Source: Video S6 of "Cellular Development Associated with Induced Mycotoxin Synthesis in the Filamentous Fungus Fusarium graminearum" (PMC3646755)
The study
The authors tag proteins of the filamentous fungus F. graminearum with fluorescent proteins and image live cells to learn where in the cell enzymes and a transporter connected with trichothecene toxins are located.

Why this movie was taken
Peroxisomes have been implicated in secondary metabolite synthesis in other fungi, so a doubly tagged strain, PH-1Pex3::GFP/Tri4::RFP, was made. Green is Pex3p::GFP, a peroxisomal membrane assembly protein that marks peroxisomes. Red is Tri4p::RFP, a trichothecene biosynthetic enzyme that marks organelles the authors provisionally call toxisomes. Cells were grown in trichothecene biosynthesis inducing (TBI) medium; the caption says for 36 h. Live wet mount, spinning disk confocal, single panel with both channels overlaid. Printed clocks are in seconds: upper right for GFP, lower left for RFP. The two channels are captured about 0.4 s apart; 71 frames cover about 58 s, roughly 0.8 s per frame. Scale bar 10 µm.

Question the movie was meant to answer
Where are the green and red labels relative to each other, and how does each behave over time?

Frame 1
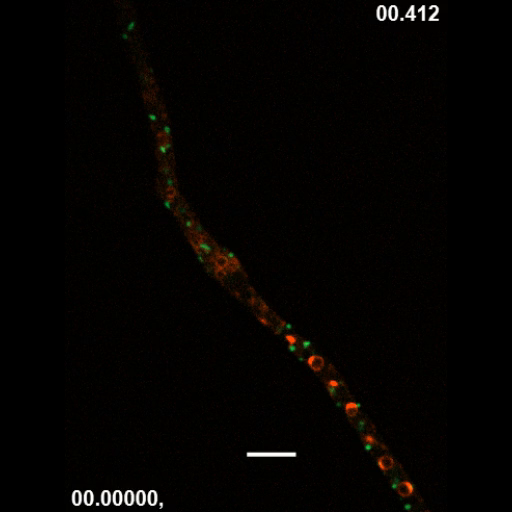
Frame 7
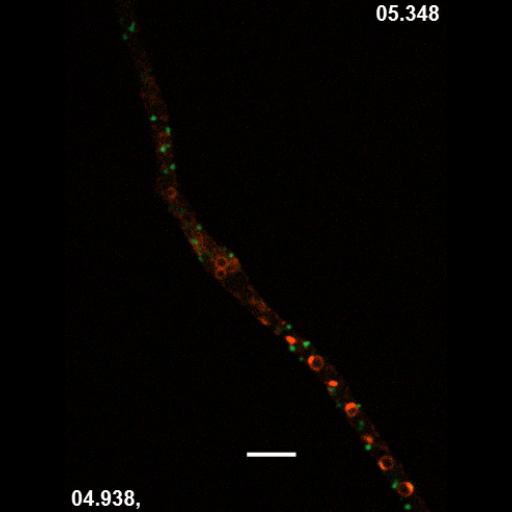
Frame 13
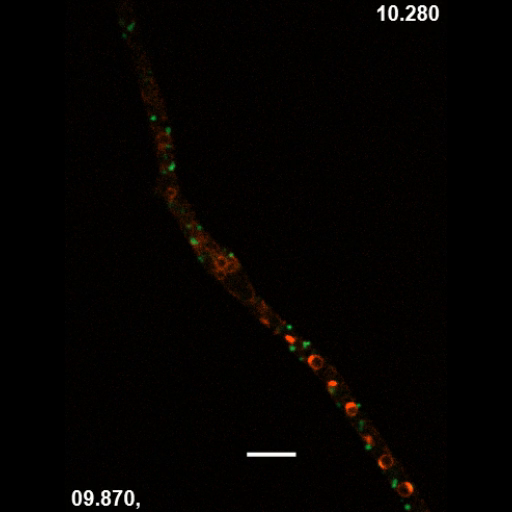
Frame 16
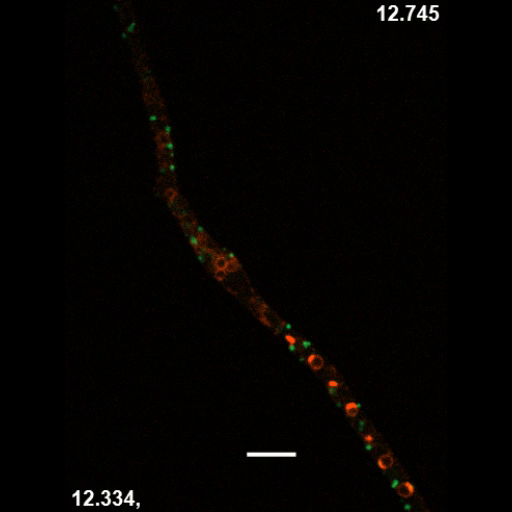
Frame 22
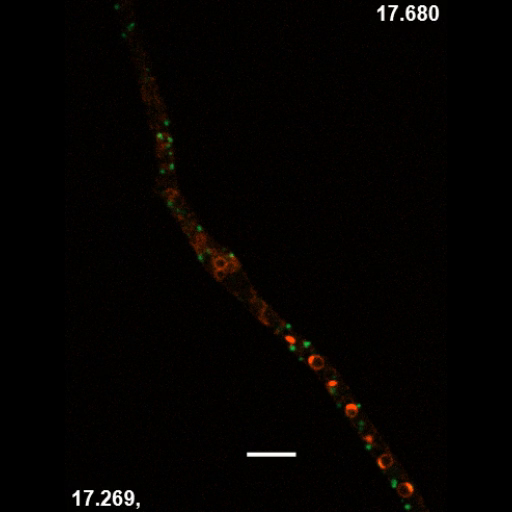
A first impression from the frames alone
Bright immobile peroxisomes gather where Tri4p changes abruptly, possibly at a septum. Seen: one peroxisome at the edge, one against the first compact body and a multi-lobed cluster on the opposite edge lie within a few micrometres of the Tri4p boundary. They are among the brightest in the hypha and barely move for 58 s, while peroxisomes above the bend run repeatedly. No peroxisome is clearly seen crossing. Knowledge: in filamentous ascomycetes Woronin bodies derive from peroxisomes and can be held near septal pores. Inference: this could be a septum with Woronin-body-forming or septum-tethered peroxisomes, separating compartments in different induction states. Neither septum nor Woronin body is labelled.

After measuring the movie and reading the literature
Toxin-enzyme step sits at a fungal cross-wall
In the one fungal thread filmed, the sudden change in toxin-enzyme brightness falls at a real cross-wall, but the bright peroxisomes just beyond it were not shown to be stiller or brighter than others in the same cell, so nothing shows that the wall holds them.

What cannot be tested comes first. No Woronin label, wall stain, exchange test or untagged control exists here, so tethering, Woronin identity and pore state stay open. Everything rests on one hypha; the three other movies opened carry no Pex3p.

The reader guessed a septum where Tri4p changes abruptly. At that site, 1 of 1, the guess is right: Fig. S3 shows the same hypha in transmitted light with a transverse wall just above the first strong compact toxisome. A second septum lies near the top. Toxisomes beyond the lower septum saturate the red display and those before it do not. Average red is less clear: part of the middle cell (29.5) nearly matches the strong cell (30.9). The paper says enzyme fluorescence begins in swollen cells and later appears in neighbours, so differences between cells are expected.

Three bright peroxisomes stay within about 6 µm of this septum for 71 of 71 frames, on the strong side. They rank 2nd, 3rd and 5th of 34 tracks; the brightest is 39 µm away. Two barely move; the one nearest the wall jitters (RMS 0.32 µm). Compared with the rest of their own cell, neither stillness (p = 0.49) nor brightness (p = 0.14) stands out, though 13 tracks give little power. Bodies in the weak cell's swelling are as still. The end of the strong cell is its GFP-richest 8 µm, which favours gathering, but only four bodies are present where 2.3 are expected, and the upper septum has no such cluster: 1 of 2.

The authors already report that peroxisomes are often non-motile in Tri4p-expressing cells. This movie leans that way (23% against 58% of tracks range over 1 µm), but the RMS difference is not significant (p = 0.10). Ordinary immobility is the simplest account, inferred rather than shown.

Woronin bodies in other ascomycetes lie about 0.1-0.3 µm from the pore, unlike bodies 4-6 µm away. A faint fixed GFP signal at 2 of 2 septa is nearer. In the movie's profile the lower one is only a shoulder of the bright peroxisome, although Fig. S3's GFP panel separates it. Autofluorescence is not excluded.

No peroxisome was seen crossing either septum; one run ended about 2 µm short of the upper one. One approach is no proof of a barrier.

Verdict: the septum at the step is real and already visible, unremarked, in the source figure. Special holding of the bright peroxisomes is not shown. Compartment differences across septa are known from Aspergillus, so what remains new is small.

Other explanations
1) Bright bodies are septum-tethered or Woronin-forming peroxisomes (about 20% for P1, 10% for P2 and P3). For: proximity, persistence, richest GFP window. Against: not shown stiller, P1 jitters, P2 and P3 are 4-6 µm away, absent at 1 of 2 septa. 2) Chance clustering or crowding at a cell end (within the best explanation; 4 bodies against 2.3 expected). 3) The faint GFP at 2 of 2 septa is Woronin bodies or peroxisome remnants (about 30%). Against: near background, lower one a shoulder of P1 in the movie, faint red nearby; septal autofluorescence or out-of-focus background not excluded. 4) Artefact: drift, bleaching and repeated frames do not explain the cluster. Orange red-display adds about 0.29 of red to green and was subtracted; saturation forbids a fold-change. 5) Plugged pore: cannot tell.

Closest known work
Nearest: PMC3646755 (source, opened): same hypha, septum visible, non-motile peroxisomes stated. Left as new: only pointing out that the step falls at that septum, and the uncertain faint septal GFP. PMC9882315 (opened, passages): A. nidulans; about half of septal Woronin bodies lack a peroxisome and septal ones have a higher Woronin-to-peroxisome marker ratio; here the marker is Pex3p, species differs, no Woronin label. PMC2690989 (opened, passages): Woronin bodies tethered 100-200 nm from the pore in most Pezizomycotina; F. oxysporum in its comparison. PMC5656841 (opened, passages): Z. tritici, 3.4 septal Woronin bodies per cell at about 0.3 µm. PMC5519613 (opened, passages): Aspergillus compartments differ, maintained by Woronin plugging; not toxin enzymes. PMC6972715 (abstract only): heterogeneity abolished without hexA. PMC6764106 (opened, passages): FgPex3; no septal localisation in passages read; cites FgPEX1/FgPEX10 work on Woronin bodies (not opened). PMC10786393 (opened, passages): toxisome formation; no septal passage returned.

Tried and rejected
Special stillness (p = 0.49) and brightness (p = 0.14) of 4 near bodies among 13: not supported, low power. Septa in general gathering bright peroxisomes: 1 of 2. Lower motility in the strong cell: p = 0.10, not established. Mean red as a cell marker: fails, varies within the middle cell from 16.9 to 29.5. Non-crossing as evidence of a barrier: only 1 clear approach. Drift and channel leakage: measured, not the cause. S1, S2, S5: cannot test it.

